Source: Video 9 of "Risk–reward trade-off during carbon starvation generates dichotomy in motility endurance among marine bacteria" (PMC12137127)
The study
The authors grow marine bacterial isolates in rich marine broth, wash them into a medium without carbon, and use video microscopy with automated cell tracking over about 2 days to measure how swimming responds to carbon starvation.

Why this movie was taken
It is an example recording of one isolate, Vibrio kanaloae 5S149, 4 h after starvation began. Cells are unlabelled and seen by phase contrast (×20), mid-plane in a chamber 1 mm thick. There is one panel, covering about 0.65 mm × 0.65 mm. The paper's tracking subtracts a median background from each image. The numbers and coloured marks are not explained in the paper; they are presumably track identities and tracked paths, not fluorescence. The video is stated to be recorded at 25 frames per second and shown in real time; recordings last about 30 s. No clock or scale bar is printed. Whole-field drift may be visible; the authors subtract it before analysis, and class cells averaging below 12 µm/s as non-motile.

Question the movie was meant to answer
After 4 h without carbon, do cells of this isolate swim, and if so, how many?

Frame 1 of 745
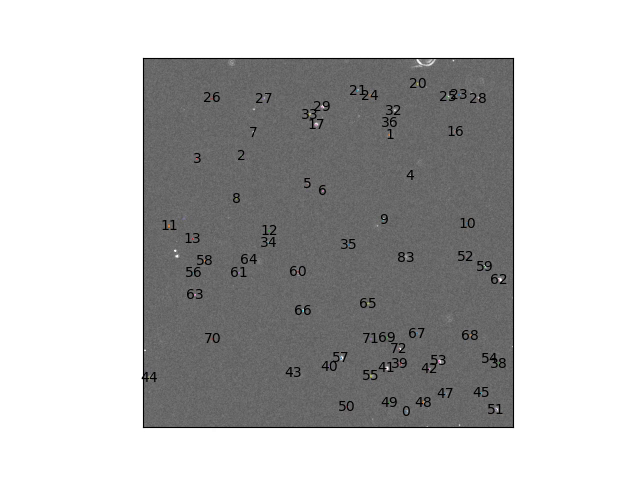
The system is a suspension of *Vibrio kanaloae*, a marine bacterium, 4 h after it lost its carbon supply. In well-studied relatives such as *V. alginolyticus*, a single sheathed polar flagellum is turned by a motor that runs on sodium flowing into the cell. The cell swims forward, reverses and often flicks to a new direction. This isolate probably works in a similar way, but its flagella cannot be resolved here.

Swimming lets a bacterium find scattered nutrient patches, but the cell must keep paying for the ion gradient and for the flagellum itself. Without external carbon, that energy has to come from internal reserves or recycled cell material. The experiment asks whether cells keep spending on the search or shut it down, and whether all cells make the same choice.

About 65 numbered objects, probably mostly single cells, are scattered through the field, generally well separated rather than gathered into large clumps. The imaged plane lies far from the chamber walls, so cells here should be free to swim; fainter, blurred bodies are probably above or below focus. The tracked marks are still points, with no path behind them, so this frame cannot separate swimmers from cells that are only jiggling or drifting.

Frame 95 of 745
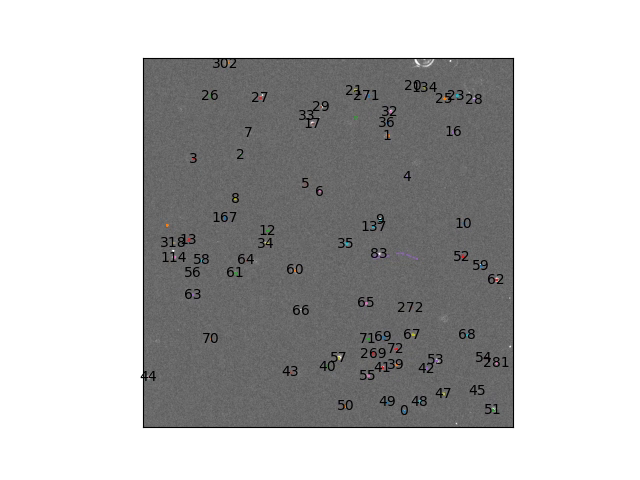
Almost all of this population is not propelling itself. Over nearly 4 s most cells keep their spacing and slip together by only about 5 µm in the same direction, which is flow or stage drift of roughly 1 µm/s.

One cell (83) clearly differs. It lingers for about a second, swims about 25 µm one way, then reverses and covers roughly 75 µm along a gently curved path in about 1.5 s, at 50–60 µm/s. It slows, and by the end is already doubling back. Nearby cells do not follow, so a current is a poor explanation; the cell's flagellum is probably turning, which would mean it still holds a usable ion gradient.

A second, slower cell moves beside cell 27. It goes about 15–20 µm away, turns, and comes back past cell 27 at up to about 30 µm/s, blurring as it goes. Its tracked path (126) covers only the start, so the tracker largely misses it. A Brownian cell could not go this far this fast.

The others may have stopped their motors, lost their flagella or run down the gradient; drifting looks the same in each case. Higher track numbers mostly replace lost ones at nearly unchanged positions, so they should not be counted as arriving cells.

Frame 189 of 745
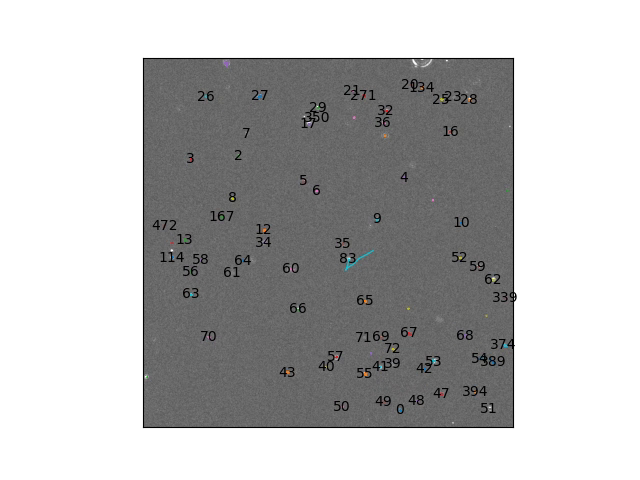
One cell (83) is still swimming fast 4 h into starvation, so its earlier slowing was only a brief pause before a turn. Over less than 4 s it doubles back several times between legs of roughly 20–70 µm, at about 55 µm/s on the fastest stretch and well above the 12 µm/s cutoff on average. It travels more than 100 µm but ends only about 50 µm from where it began.

Successive legs meet at sharp, acute angles instead of retracing one line. This would fit a polar flagellum switching rotation, with some flicks as in *V. alginolyticus*, though neither the flagellum nor the cell's orientation is visible. Such turning requires a powered motor and probably a working switch, and it makes this cell search locally.

The second, slower cell leaves cell 27 and travels about 50 µm at some 15–20 µm/s on average, as a faint, out-of-focus body that carries no track number. It is therefore also swimming, on a slower and less direct course.

The other neighbours again only share the slow drift of about 1 µm/s. Medium, temperature and flow are common to all of them, so the difference probably lies within the cells, in their energy reserves, motor state or flagella.

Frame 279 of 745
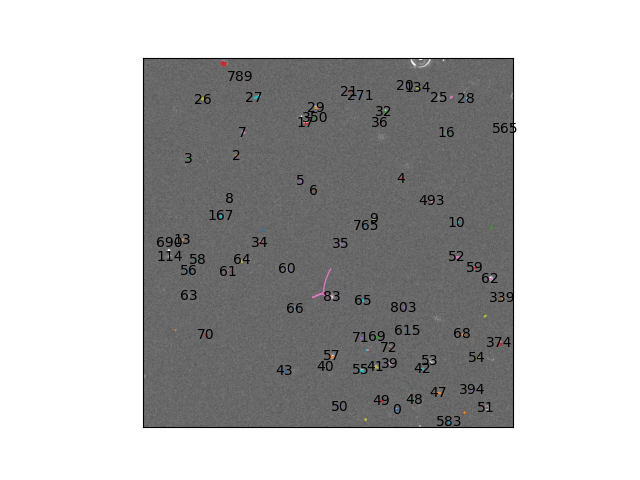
The fastest swimmer, cell 83, alternates pausing and swimming. For about a second it stays almost in place. It then makes a curved run of about 75–80 µm at roughly 50–60 µm/s, veers sideways for about 20 µm, and reverses almost along its own path. It ends about 70 µm from its starting point.

The pause refines the earlier reading: this cell can stall for longer than a quick turn would take. A long swim straight up or down should have carried it out of focus, so a motor stop or slowdown is likelier, though tracking gaps leave some doubt. Its quick return to full speed argues against a steadily collapsing ion gradient. The sideways turn resembles a flick and the near-retracing turn a simple reversal, as in a run-reverse-flick swimmer.

The slower cell also reverses: it swims on out of focus, turns about, goes back some 25–30 µm and turns again, averaging about 16 µm/s. It gains a track number (789) only at the end, as it nears focus, so the number marks a cell already present and not a new arrival.

The rest still drift together at about 1 µm/s. That makes two swimmers among some 65 tracked objects, a small active minority.

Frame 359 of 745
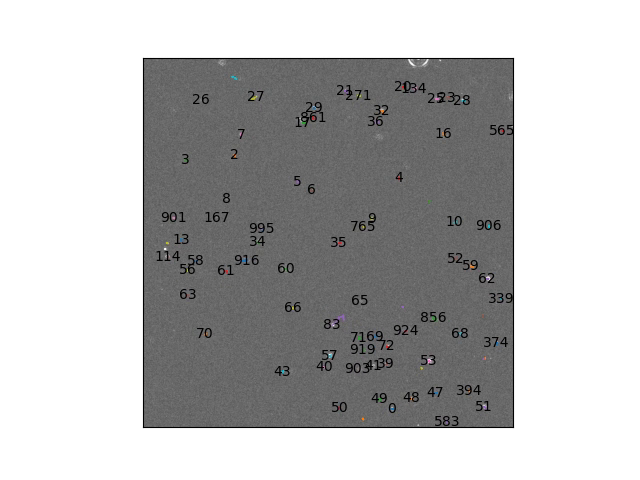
Cell 83 is again swimming in bouts, but this one is slower. It leaves its last reversal on a smoothly bending path of about 45 µm, at nearly 40 µm/s at first and then at less than half that. For about a second it makes almost no headway, before turning sharply and covering roughly another 20 µm. Even with the stall it averages above 20 µm/s, over the 12 µm/s cutoff.

The cell fades from view as it slows and brightens again as it resumes, so it probably left the focal plane for a moment. Part of this stall may therefore be swimming through the depth of the chamber; a fluctuating ion gradient or motor output could still contribute. The slowing is not proof of energy running down.

The slower second cell, now track 789, mostly lingers near the blurred body at the field's edge. It moves back and forth over 10–15 µm at about 8 µm/s on average, below the cutoff for now but still several times faster than its passive neighbours. It too seems to swim intermittently.

The other tracked cells share the drift of about 1 µm/s, with no new recruit.

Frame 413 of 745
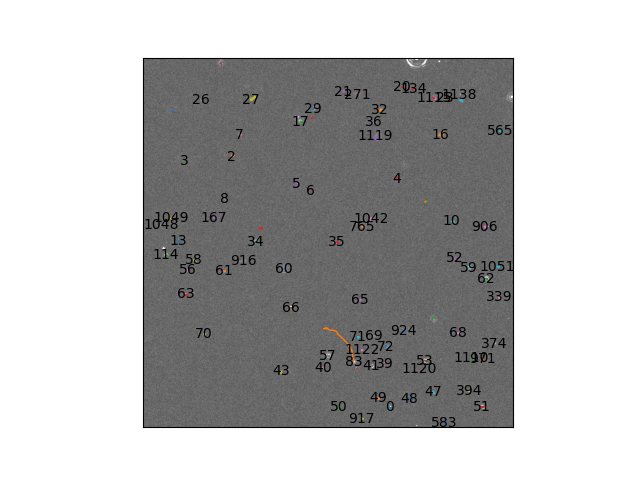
Cell 83 regains its full swimming speed, so its earlier slowing was temporary and not the start of a shutdown. It completes the slow leg, doubles back at a sharp angle, and speeds up from roughly 35–40 µm/s to about 55–65 µm/s. It covers around 95 µm in just over 2 s without a clear stall, then bends to a new heading. A reversal of the flagellar motor would explain the first turn; the later bend could be a flick or simple reorientation.

Forward and backward swimming can differ in speed in polar-flagellated bacteria, and tilt through the focal plane also changes apparent speed, so this rise need not reflect more energy. It does show that the cell can still supply its motor with ample power.

The slower cell also speeds up again. After its pause near the field's edge it loses its track number, but it remains visible as a blurred body that heads back toward cell 27 at about 25 µm/s, covering some 25 µm. Both swimmers thus recover from slow spells. The rest drift together at about 1.5 µm/s.

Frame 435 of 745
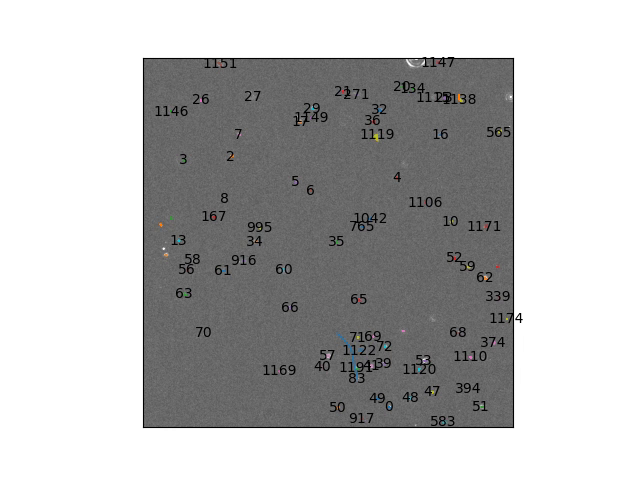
Cell 83 keeps swimming on the heading it had just taken, without reversing, but its motor output or orientation changes on the way. It adds roughly 30 µm in about 0.9 s, fastest at the start (around 45 µm/s) and at perhaps half that by the end, when it also starts to dim. A tilt out of the focal plane would explain both; a falling motor speed could add to the slowing. A slowdown this short says little about its energy reserves.

The path now joins the previous leg through a fairly smooth bend, with swimming continuing beyond it. That makes simple reorientation during a run likelier than the flick suggested earlier, since a flick normally gives an abrupt kink.

The slower cell completes its return to cell 27 at about 20 µm/s, still untracked. The remaining cells show only slow shared drift. A new track number (1191) appears beside the path cell 83 has just left, but shows no run of its own; it is probably a non-swimming neighbour or a tracking fragment, so the count stays at two swimmers.

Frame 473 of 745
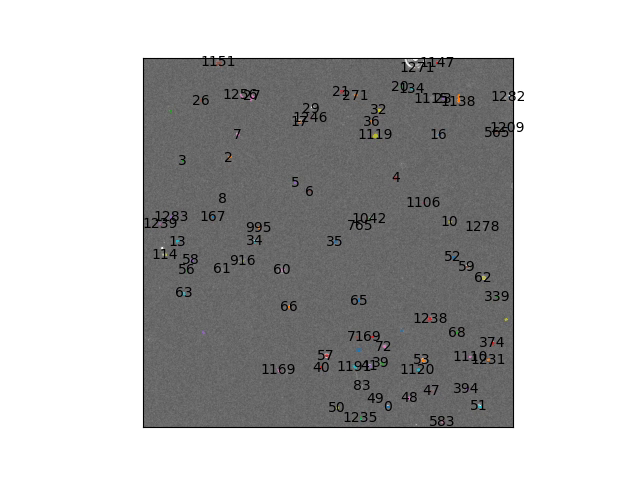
Cell 83 has nearly stopped moving within the plane. It continues along its heading for roughly 15–20 µm in the first half second, slowing from about 30 µm/s, then stays almost in place for the remaining second while its recent path shrinks away behind it. Water resistance stops a bacterium almost instantly once thrust ends, so a slowdown this gradual is not momentum. The cell also fades steadily as it slows, so it is probably tilting and swimming out of the focal plane; weakening motor output remains possible. Its last position alone cannot separate the two.

Over this interval the cell averages only about 12 µm/s, right at the motility cutoff, so a brief observation could misclass a swimmer that pauses or changes depth.

The slower cell, beside cell 27, moves only about 15 µm at roughly 10 µm/s, and is now picked up as track 1256. The other cells have shown no runs over nearly 19 s, so pauses of this length cannot explain their inactivity. They still share the drift of about 1.5 µm/s.

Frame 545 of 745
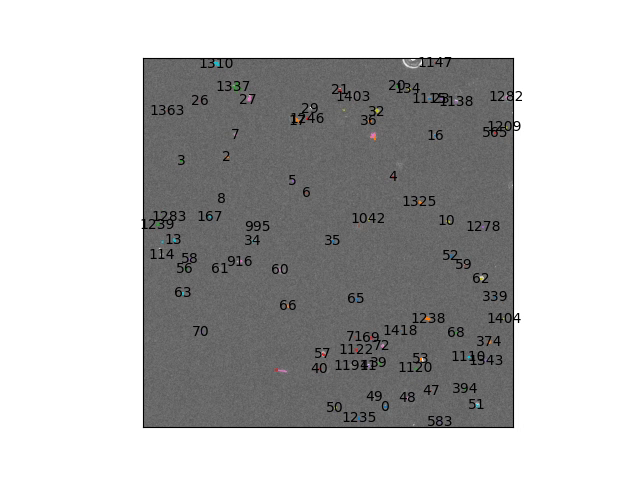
Cell 83, the faster of the two swimmers, drops out of tracking at the start of this interval, with no in-plane run toward an edge, and no body remains at its last position. It had faded while slowing, so it has probably moved up or down out of focus with its motor still running. Its loss is therefore not evidence that starvation stopped it.

The slower swimmer carries on beside cell 27, now as track 1337. It runs about 20–25 µm away from cell 27 at up to roughly 17 µm/s, turns, and comes part of the way back. Its zigzag path is therefore real but weak swimming, with an average of about 12 µm/s, right at the motility cutoff.

A new path about 20 µm long appears near track 1342. Two faint bodies had been sitting side by side there for several seconds, about that distance apart, so the path is most likely a jump of the tracker from one to the other. It does not show another swimmer, or cell 83 returning.

The rest still share a drift of about 1.5 µm/s, so no general return to swimming is visible.

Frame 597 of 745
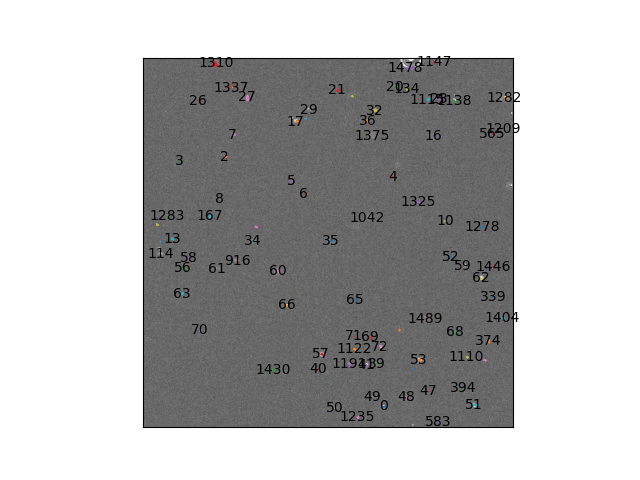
The sampled population has only one visible swimmer left, and it is nearly idle: for about 2 s no cell makes a long directed run, and cell 83 does not reappear under its own track. The slower swimmer (1337), near cell 27, shuttles back and forth over about 10 µm, averaging roughly 8 µm/s. That is below the motility cutoff but several times the motion of its neighbours, so its flagellum probably still works weakly or in short bouts.

The remaining cells keep their spacing and share a drift of a little over 1 µm/s, the passive motion expected of cells whose flagella produce no useful thrust. The short path near track 1342 is now track 1430, which stays in place and drifts with its neighbours, as expected for a jump between two non-swimming bodies. Track 1375 also jitters on the spot without advancing.

Cell 83 had full speed shortly before it faded, so its absence probably reflects its leaving the thin focal slice, not a shutdown. With so few swimmers, one departure halves the visible count.

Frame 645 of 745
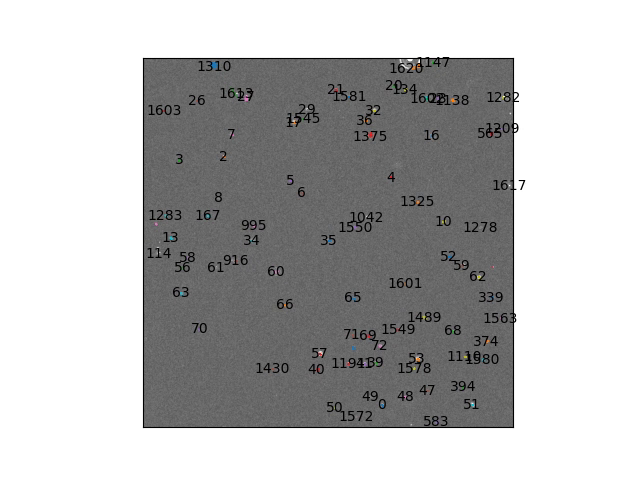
The slower swimmer makes another clear run. From its resting area it swims about 25–30 µm in a second toward cell 27, at up to roughly 30 µm/s, then turns and goes about half of the way back. Track 1337 ends during this run and 1613 takes over, so the two numbers mark one cell. It reverses close to cell 27, as a switching polar motor would allow. Cell 83 has now gone about 7 s without returning under its own track.

The others keep their spacing and share a drift of a little over 1 µm/s. Swimmers and non-swimmers keep in focus for very different times. A non-swimmer diffuses only a few micrometres over the 26 s so far, which fits the many original tracks (such as 4, 52 and 65) still in place. A swimmer at 50 µm/s could leave the focal slice in about a second, while a slow one that keeps turning can stay. Fast swimmers from elsewhere in the chamber should cross this slice now and then, so their absence suggests they are scarce in the surrounding fluid too.

Most new numbers mark objects already present. Track 1601 appears without an incoming run and then stays put.

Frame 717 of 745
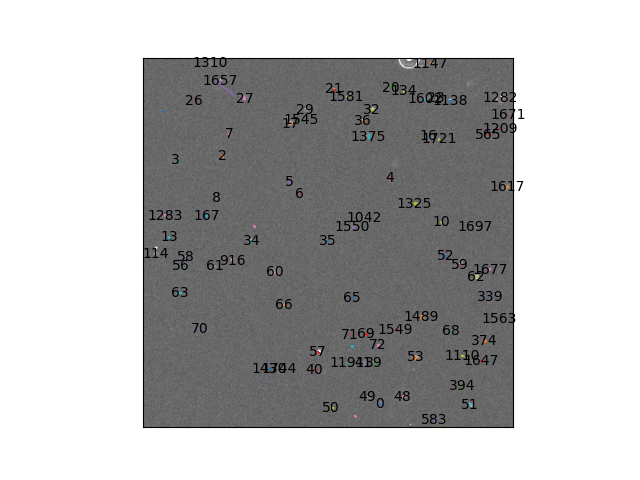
The slower swimmer runs again, now as track 1657. It lingers near cell 27, where 1613 had been, then moves off on a nearly straight path of roughly 35 µm in about 1.5 s, reaching about 30 µm/s or slightly more before it slows. The passive neighbours do not follow, so drift or Brownian motion cannot explain it, and the body itself can be seen moving, so it is not a tracking jump.

This run retraces much of the stretch the cell had swum toward cell 27 just before. Such back-and-forth travel along nearly the same line is what motor reversals without a large flick would give. It also keeps the cell local, so a working motor here yields little net exploration. A cell that has been moving in this neighbourhood since the start cannot be cell 83 returning, because cell 83 was several hundred micrometres away when it was lost.

The other cells still share a drift of about 1 µm/s, so there is no general resumption. New numbers such as 1721 and 1744 show no runs.

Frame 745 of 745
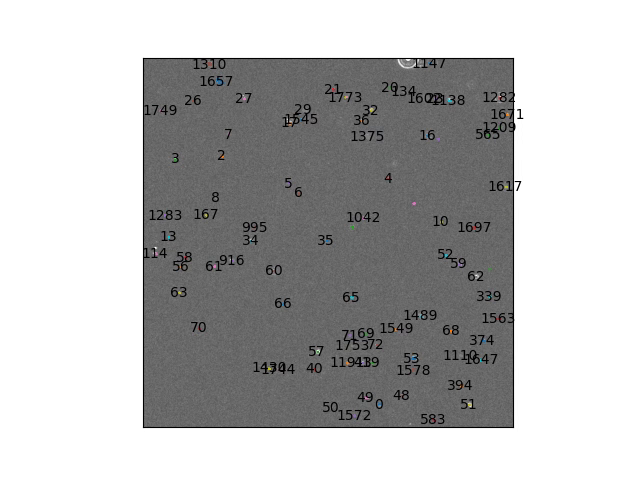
The slower swimmer, track 1657, has stopped making headway. Its recent path shrinks away over about a second while it shifts back and forth by 5–10 µm, more than its neighbours but without a directed run. A run followed by a stall is how it has behaved throughout, so this is probably another pause and not a shutdown.

The other cells keep their spacing and share a drift of about 1–2 µm/s. New numbers such as 995, 1572 and 1753 mark cells that were already in place.

Over 30 s, then, some cells do swim 4 h into starvation, but very few: two among roughly 65 tracked objects, about 3%. One (83) was fast, at 50–60 µm/s, until it left focus; the other swam in slower bouts of up to about 30 µm/s and stayed within some 75 µm. Cell 83's speed shows that starvation need not disable the motor. The others have probably stopped their motors, lost their flagella or run down their ion gradient; other *Vibrio* species are known to eject polar flagella when nutrients run out (PMC6424402). This movie cannot say which, nor, without a recording before starvation, whether carbon loss caused it.

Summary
*Vibrio kanaloae* probably swims with a polar flagellum turned by an ion-driven motor, as its relatives do. Starved cells must fuel this search for food from internal reserves. Four hours into starvation, nearly all tracked cells made no headway of their own. From 0 to 30 s they kept their spacing and moved together by about 30–50 µm, a passive drift of 1–2 µm/s.

Two cells were exceptions. Cell 83 lingered for about a second, then until about 18 s made repeated runs of 20–95 µm, often at 50–60 µm/s. Sharp reversals and smoother bends broke up the runs, along with apparent stalls of about a second (near 8, 13 and 18 s). Tracking lost it at about 19 s; it had faded while slowing, so it probably left the focal slice. A second, slower cell swam near cell 27 for the whole 30 s, often out of focus and under several track numbers (126, 789, 1256, 1337, 1613, 1657). It averaged about 14 µm/s, with bouts up to about 30 µm/s (for example near 2.5, 16, 24 and 27 s), pauses and reversals, and it stayed within roughly 75 µm. No general return to swimming occurred.

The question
Yes, some cells swim, but very few: two among roughly 65 tracked objects, about 3%. Cell 83's paths show this best (frames 95, 189, 279, 413 and 435); frames 645 and 717 show the slower swimmer. Frames 1, 597 and 745 show the many original cells that only drifted. The movie answers clearly that swimmers are a small minority, but only partly how many. Broken tracks inflate identities and split the slow swimmer, fast swimmers leave the thin slice quickly, and two cells give a poor percentage. Without an earlier recording, it cannot show that carbon loss stopped the others.

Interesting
1. The few swimmers differ: cell 83 kept high speed, the second cell swam slowly in bouts, and the rest showed none. Cells may differ in flagella, reserves or motor state; other *Vibrio* species eject polar flagella when nutrients run out (PMC6424402). That most cells are passive is fairly certain, its cause unknown. Stain flagella and membrane potential in tracked cells, then add carbon; quick recovery would favour idle motors over lost flagella.

2. Both swimmers alternated runs with apparent stalls. Motor output may fluctuate, or brief pauses may save energy. Confidence is low for cell 83, which faded during two of its stalls (near 13 and 18 s) as if moving in depth, and moderate for the slower cell. Three-dimensional tracking, before and during starvation, would separate these.

3. Cell 83 turned both by near-retracing reversals and at sharp angles, so it may still run, reverse and flick, keeping its motor switch working while starved. Moderately sure of reversals, less of flicks. High-speed imaging with labelled flagella, and a test for chemotaxis toward nutrients, would show whether directed search survives.

